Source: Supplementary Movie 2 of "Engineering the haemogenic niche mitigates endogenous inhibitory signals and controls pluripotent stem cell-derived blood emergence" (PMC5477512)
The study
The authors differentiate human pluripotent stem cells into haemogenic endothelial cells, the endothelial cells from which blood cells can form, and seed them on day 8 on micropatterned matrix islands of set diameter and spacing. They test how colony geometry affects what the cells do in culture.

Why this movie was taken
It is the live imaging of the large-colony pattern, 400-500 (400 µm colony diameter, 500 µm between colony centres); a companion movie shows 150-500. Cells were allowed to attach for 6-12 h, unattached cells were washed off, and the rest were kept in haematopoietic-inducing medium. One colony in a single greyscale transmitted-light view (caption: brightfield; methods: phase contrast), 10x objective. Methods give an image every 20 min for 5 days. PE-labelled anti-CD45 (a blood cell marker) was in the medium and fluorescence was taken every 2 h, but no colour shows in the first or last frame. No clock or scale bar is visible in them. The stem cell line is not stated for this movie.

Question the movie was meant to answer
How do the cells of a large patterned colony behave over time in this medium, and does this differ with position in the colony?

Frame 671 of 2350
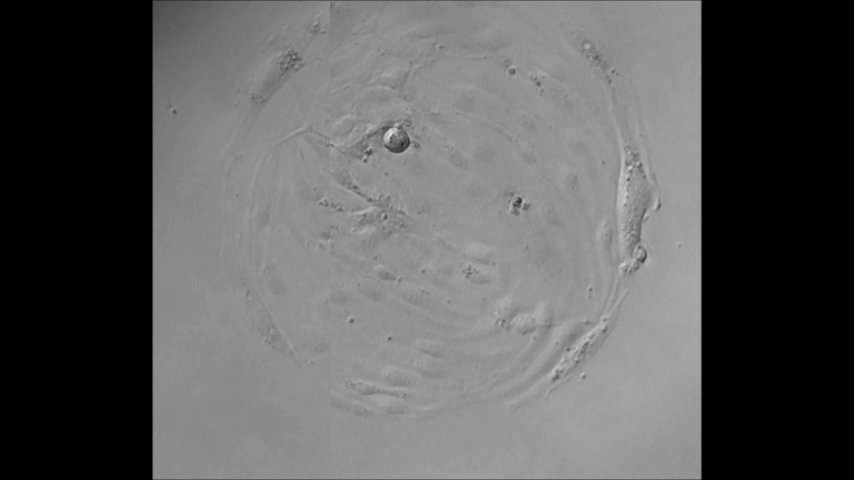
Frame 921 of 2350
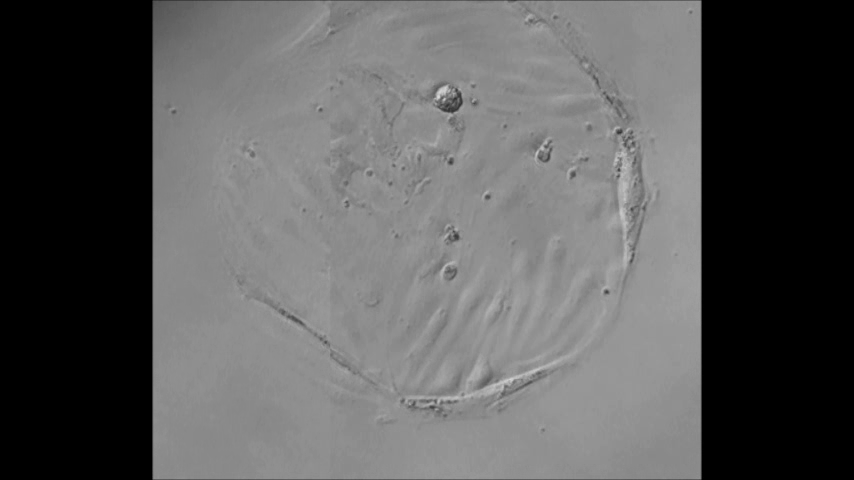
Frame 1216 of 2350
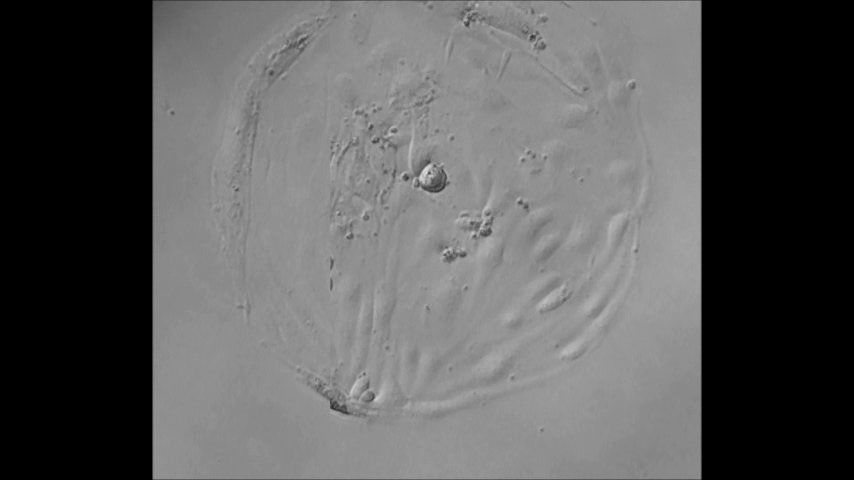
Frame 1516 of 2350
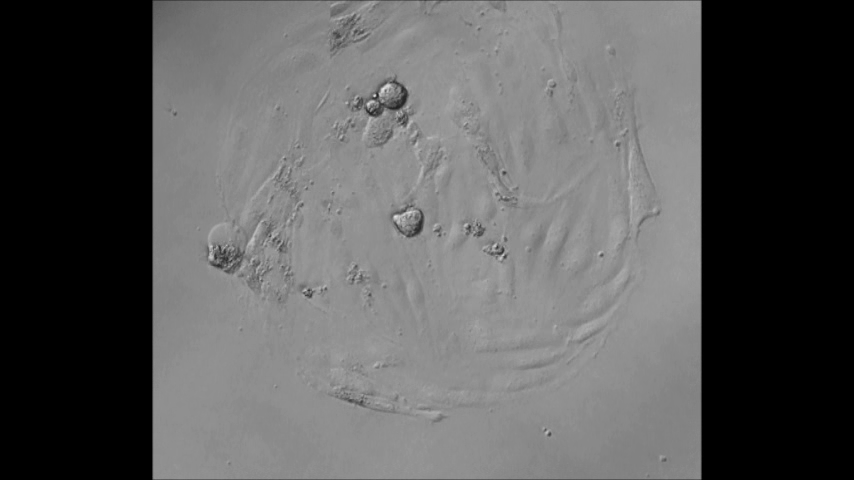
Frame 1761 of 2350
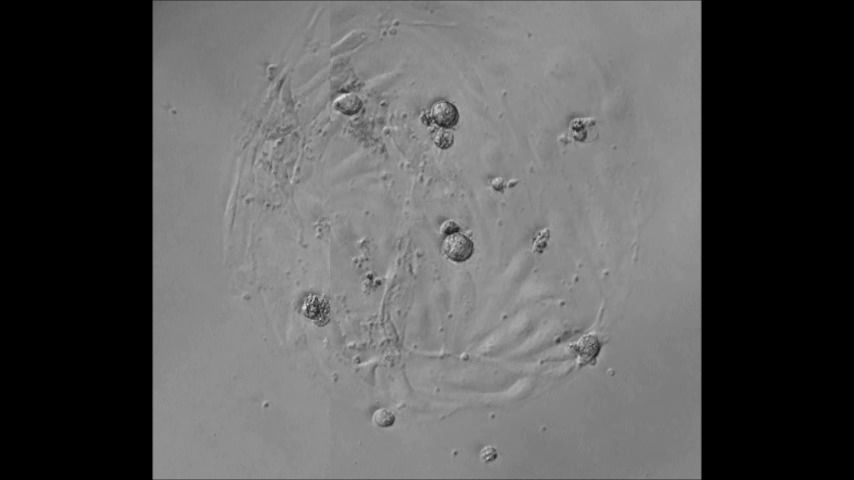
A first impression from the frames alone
The turning stalls while spindles point radially and resumes when they curve into arcs. Sampled frames show spindles following the rim around frame 671. They stand in a radial fan in the lower half from about 805-1408, then lie in circumferential arcs from about 1475 and in spiral arcs by 2321-2346. The notes record clockwise turning slowing within 671-921, stalling and weakly reversing in 921-1216, and becoming a coherent anticlockwise swirl only later. The reversal may therefore be a passage through a non-rotating, aster-like state rather than a simple flip of direction. Established: confined spindle-cell sheets can form spirals and asters. Inference: the orientation of the cells gates rotation, and the fan erases memory of the earlier direction.

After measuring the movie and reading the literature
Cell tilt, not radial fans, tracks colony turning
In one round colony of blood-forming endothelial cells, turning changes from clockwise to anticlockwise about half way through the movie; a radial fan of cells does appear in the lower half, but how radial the cells lie does not predict how fast the colony turns, whereas the left- or right-handed spiral tilt of the outer cells usually goes with the turning direction, here and in one smaller colony.

The first reader saw spindle cells go from rim-following to a radial fan and back to arcs while turning slowed and reversed, and proposed that orientation gates rotation and that the fan erases memory of direction. What cannot be tested comes first: there is one large colony, one main reversal and no perturbation, so neither gating nor memory can be proved here.

The ingredients are real. With repeated frames removed and drift below one pixel, two flow measures show clockwise turning peaking at frames 671-805, crossing zero at about 1080-1130, then anticlockwise. The fan is plain in the lower half at about 829-1409, as a mixed field: radial fraction rises from 0.10 to about 0.5, dips to 0.32 and returns to 0.54. Turning rates are lower limits.

Gating is not supported. Lower cells turn at +1.24 deg/h under the first full fan; the upper half turns at -1.45 while the fan stands below; the most circumferential cells, at 400-600, barely turn. Radial order and turning rate are not related overall (r -0.34, p 0.26). In the reader's favour, the lower half is slow at 1073-1475 and speeds up afterwards, and one outer sector does show the predicted relation, with orientation lagging.

Turning goes better with the hand of the spiral: outer ends of cells lead in the direction of turning. In the outer ring r is 0.93 (detrended 0.87, p 0.003). In the 150-500 colony it is 0.85, or 0.69 without an early burst (p 0.012). Seven of ten reversals have a matching tilt flip: 2 of 3 and 5 of 7, the latter against about two expected by chance (p 0.048). Against it: only 5 of 8 sector tests in each movie are significant; inside 671-1475 the detrended link is not (p 0.25); the displacement version fails in the second half; the large colony holds about three independent points. Tilt lags flow in one colony and slightly leads in the other. The association is seen; its cause is not.

The source paper uses the movies to count blood-cell budding. Its patterned-colony figures, including Supplementary Fig. 7, are static, though Fig. 3 decoded only in part. The nearest opened paper has confined fibroblasts becoming radial as motion stops and cites myoblast spirals turning into asters. This is a new case of a known kind; what is left is the joint change of hand and direction in two colonies.

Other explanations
1. Fan gates rotation (first reader). For: lower half slow at 1073-1475, fast at 1475-1609; outer upper sector S vs |omega| r -0.70, p < 0.005 (best lag has orientation following flow; one of ten sector/ring tests). Against: lower half turning at +1.24 deg/h under the first fan; upper half turning during the fan; little turning at maximum circumferential order; lower half S vs |omega| r +0.22, p 0.21, ring versions -0.24 and -0.03. 0.08.
2. Fan erases memory of direction. One event, untestable; clockwise turning outlived the first fan episode. 0.05.
3. Chance agreement of slow drifts. For: about 3 independent points in the large colony, detrended r not significant inside 671-1475. Against: phase-randomised and detrended tests over each whole series, and 5 of 7 reversals in the second movie. 0.2.
4. Artefact: drift (<1 px), repeated frames (removed), tile seam (median background subtracted), constant DIC shear bias (cannot flip a sign alone), floating cells (clipped, late small-colony data left out). Shared image texture in both measures is not fully excluded; cross-ring correlations, which use different pixels, stay at 0.49-0.74. 0.05.
5. Large rim cells or shedding cells steering local flow: seen at the rim, untested. 0.2 as a contributor.

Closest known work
Nearest opened: PMC8478414. Rat embryonic fibroblasts in circular patterns align radially at the boundary as motion falls to nearly zero; its discussion describes C2C12 myoblasts passing from spiral tissue flow to asters and mounds (Blanch-Mercader 2021, Guillamat 2020; not opened). Same: spirals, radial order, slowing with radial order. Differs: here radial order is partial, internal and transient, turning occurs during it, and turning later has the opposite sense. PMC10942803 (opened): C2C12 chirality on rings, a strong fixed bias that reverses with Latrunculin A; here the hand changes over time without a drug. Abstracts only: PMC4686989 (polarity-velocity alignment model of confined rotation), PMC9943890 (rotation of free epithelial colonies), PMC6527183 (endothelial clockwise bias on rings). LEFT AS NEW: joint change of spiral hand and turning direction within a colony, in 2 haemogenic endothelial colonies. The unopened myoblast papers may already cover the spiral-flow link itself.

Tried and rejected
First PIV run gave no output, rerun inside the disk. Motion along versus across the cell axis in the fan: medians 1.1-1.3 against 1.0-1.4 px/image, no evidence that cells switch to crawling radially; aperture effects limit this. Tilt-flow link at inner radii is weaker (large 0.69, small 0.54; cross-ring 0.49-0.74). Left sector not significant in the large colony (0.42 and 0.63, p 0.41 and 0.09); inner upper -0.01; small inner right 0.29, left -0.18. S vs |omega| in the small colony is positive in sub-windows (0.32 to 0.82). Passive winding by a faster inner ring would give the opposite tilt at 671-805 (inference from inner 2.7, outer 0.9 deg/h). Small-colony data after 1800 left out for floating cells (r 0.86 there).

